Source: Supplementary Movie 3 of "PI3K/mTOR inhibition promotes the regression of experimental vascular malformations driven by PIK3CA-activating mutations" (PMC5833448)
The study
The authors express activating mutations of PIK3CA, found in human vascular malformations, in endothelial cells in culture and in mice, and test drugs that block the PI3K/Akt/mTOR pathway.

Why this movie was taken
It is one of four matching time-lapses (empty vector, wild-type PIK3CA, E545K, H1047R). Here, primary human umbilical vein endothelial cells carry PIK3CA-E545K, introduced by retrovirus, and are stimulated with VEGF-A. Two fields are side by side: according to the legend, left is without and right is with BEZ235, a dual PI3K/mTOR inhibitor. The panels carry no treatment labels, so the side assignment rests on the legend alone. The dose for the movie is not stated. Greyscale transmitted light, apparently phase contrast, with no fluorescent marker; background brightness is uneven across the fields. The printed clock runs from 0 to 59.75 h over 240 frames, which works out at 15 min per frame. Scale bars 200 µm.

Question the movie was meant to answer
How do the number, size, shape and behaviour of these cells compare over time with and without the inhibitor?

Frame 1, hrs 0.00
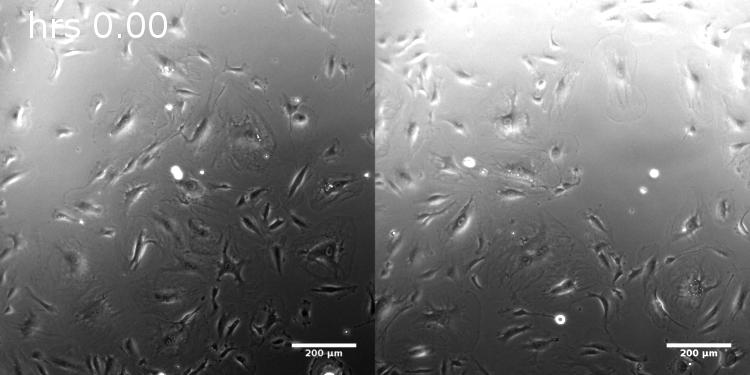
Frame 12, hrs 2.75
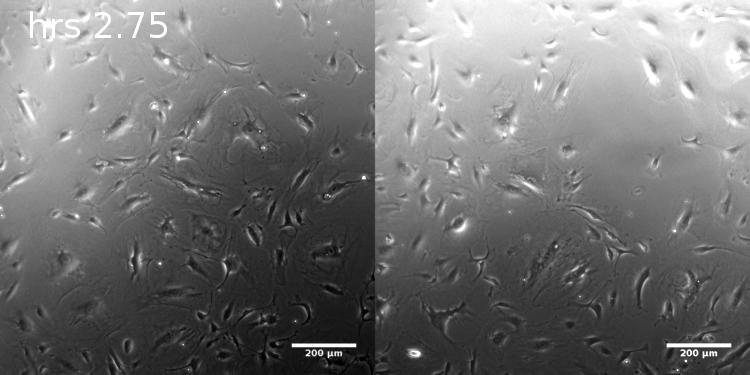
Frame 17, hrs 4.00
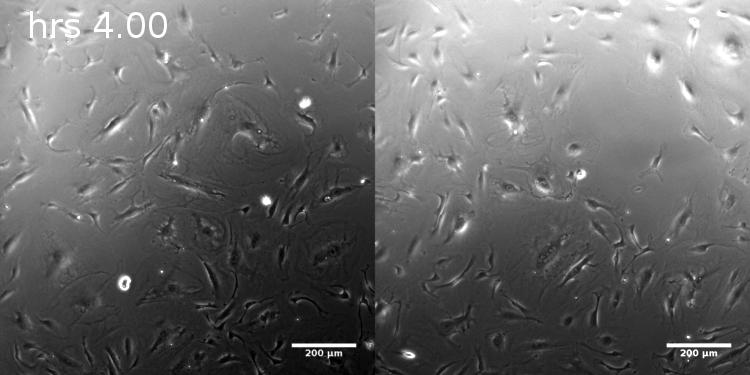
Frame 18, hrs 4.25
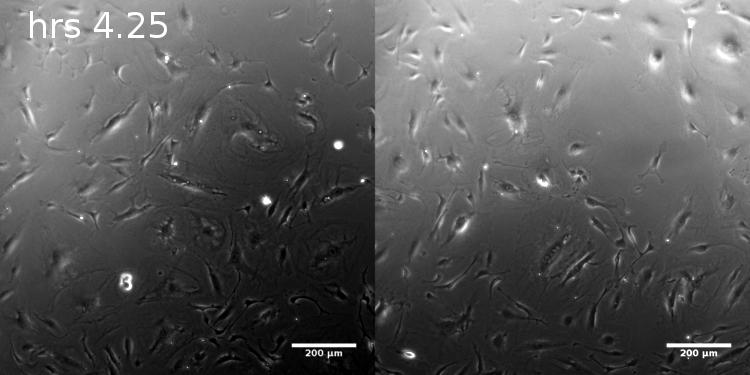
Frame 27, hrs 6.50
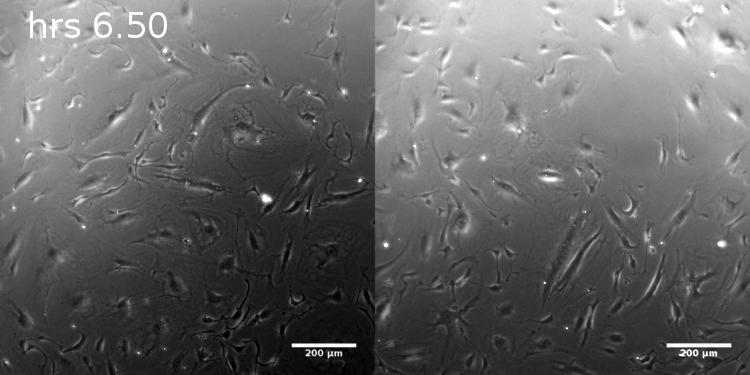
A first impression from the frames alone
Presumed BEZ235-treated E545K cells gain in number while the presumed untreated cells are lost. Seen: counts start level. By 24 h the treated field has about 1.6 times as many cell bodies, and from 39 h more than twice as many. The notes' counts show loss on one side and gain on the other. Known: blocking PI3K and mTOR usually slows growth and can raise endothelial death, so this sign is unexpected. The matching right-hand fields did not gain (empty vector and wild type fell, H1047R stayed level). Inference: sustained E545K signalling may be toxic or cause weak adhesion in these cells, with the inhibitor relieving it. Swapped panels, net immigration or field choice would give the same picture.

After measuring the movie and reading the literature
Movie halves may carry the wrong drug labels
In two movies of mutant vessel-lining cells, 21 of 22 clear cell divisions seen after the first 12 hours were in the half said to contain the growth-blocking drug, the reverse of the authors' own drug result, so the two halves may be swapped in the legend, though this could not be tested directly.

Panel identity could not be tested: there are no labels, raw files or pathway stains, and one field per condition. What follows supports a swap by inference only.

The first reader saw E545K cells accumulate in the half said to contain BEZ235 and decline in the other, and proposed that the drug relieves toxicity of the mutation. The gain is real but smaller and later than stated. The right field goes from 54 to 119 detected bodies and the left from 64 to 54; the ratio is 1.1 at 24 h, 1.4 at 39 h and 2.2 at the end. Hand counts in coded tiles agree for the right (46 to 64) but show no left loss (41 to 43). Drift and frame jumps do not explain it.

The more telling difference is division, scored on shuffled strips as rounding followed by two daughters. In E545K the left has five clear divisions, all by 9.5 h; the right has fifteen, nine after 12 h. In H1047R the left has five, one late; the right has twenty, twelve late. Together, 21 of 22 clear late divisions lie on the right (P=0.0002 given cells present), or 34 of 39 with less certain events. The 12 h cut was chosen after seeing the data.

The paper reports that BEZ235 sharply cuts EdU labelling in both mutants and that in these movies treated cells stopped proliferating. The left half fits that better, yet the legend calls the right treated. I favour reversed panels in the two mutant movies at about 65%.

Several measurements go against this or do not help. The right half's division rate also falls, about fourfold in E545K and threefold in H1047R. Late rates on both sides are low, so they do not identify drug by level. The empty-vector and wild-type movies do not assign a side, although drug lowers EdU there too; wild-type left grows slightly more than right. Giant cells persist on both sides, although the paper says senescent cells died rapidly. The right gained about 65 objects but I found only 15-18 divisions, so entry from outside, missed divisions or over-segmentation must contribute; I did not track edges or deaths.

Field differences under a correct legend keep about 20%, true rescue by the drug about 7%. I did not open Figs S1 and S2. Nothing new about biology is claimed: the source paper already reports the drug effect, and what remains is a mismatch between its text and its legend. Anyone reusing the mutant movies should confirm panel identity from the raw files first.

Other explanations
1) Legend correct, with well or field differences (density, lighting, medium): about 20%. For: one field each; left fields darken and division detection may differ; the right also slows. Against: same direction in both mutant movies. 2) Legend correct and BEZ235 relieves toxicity of the mutation (first reader's idea): about 7%. For: the legend, lower senescence with drug in Fig S3C. Against: Fig 5b and the text, and Fig 3a growth of untreated mutants with VEGF-A. 3) Other or mixed causes: about 8%. Net immigration is a likely contributor under every rival: the right rises by about 65 detector objects against 15-18 divisions found; an empty upper-right tile went from 3 to 13 cells. Entry, missed divisions and over-segmentation were not separated, so division is not shown to cause most of the gain. 4) Detector or lighting artefact as sole cause: unlikely for the right gain (hand counts agree in sign), possible for the left loss in E545K (hand counts show none).

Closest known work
Nearest, opened: PMC5833448 (source; passages, four figures/plates and legends). Same cells, drug and movies; it reports that drug stops proliferation. What is left is only the mismatch between its text and the legend's panel order. Opened (abstract and some methods): PMC3348043, BEZ235 moderately raises apoptosis and radiation killing in HUVEC; no PIK3CA mutation. Seen only as search openings, not opened: PMC5542201 (BEZ235 in PIK3CA-related overgrowth) and PMC3813482 (mTOR inhibition and senescence). Four searches returned nothing showing BEZ235 increasing PIK3CA-mutant endothelial cells; that is a limited search.

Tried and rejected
First detector: inflated counts in the dark left corner (E545K left rose 81 to 110 on it, right 63 to 173), replaced by a brightness-clipped version. Automatic round-object counts: mostly debris and floaters. Stricter division screen: E545K 3 vs 9, H1047R 4 vs 8 clear, same direction but not independent. Controls on the stricter screen only: empty vector 2 vs 3, wild type 1 vs 5 clear, all by frame 73, plus less certain events later on both sides; no side assignment possible. WITHDRAWN: the P value in a check that included probable events used a total of 38 where the tally is 39. One script returned nothing. Strips were blinded to side, but I had already seen the movies, one observer scored everything, and in the second screen the two mutants were in separate blocks.

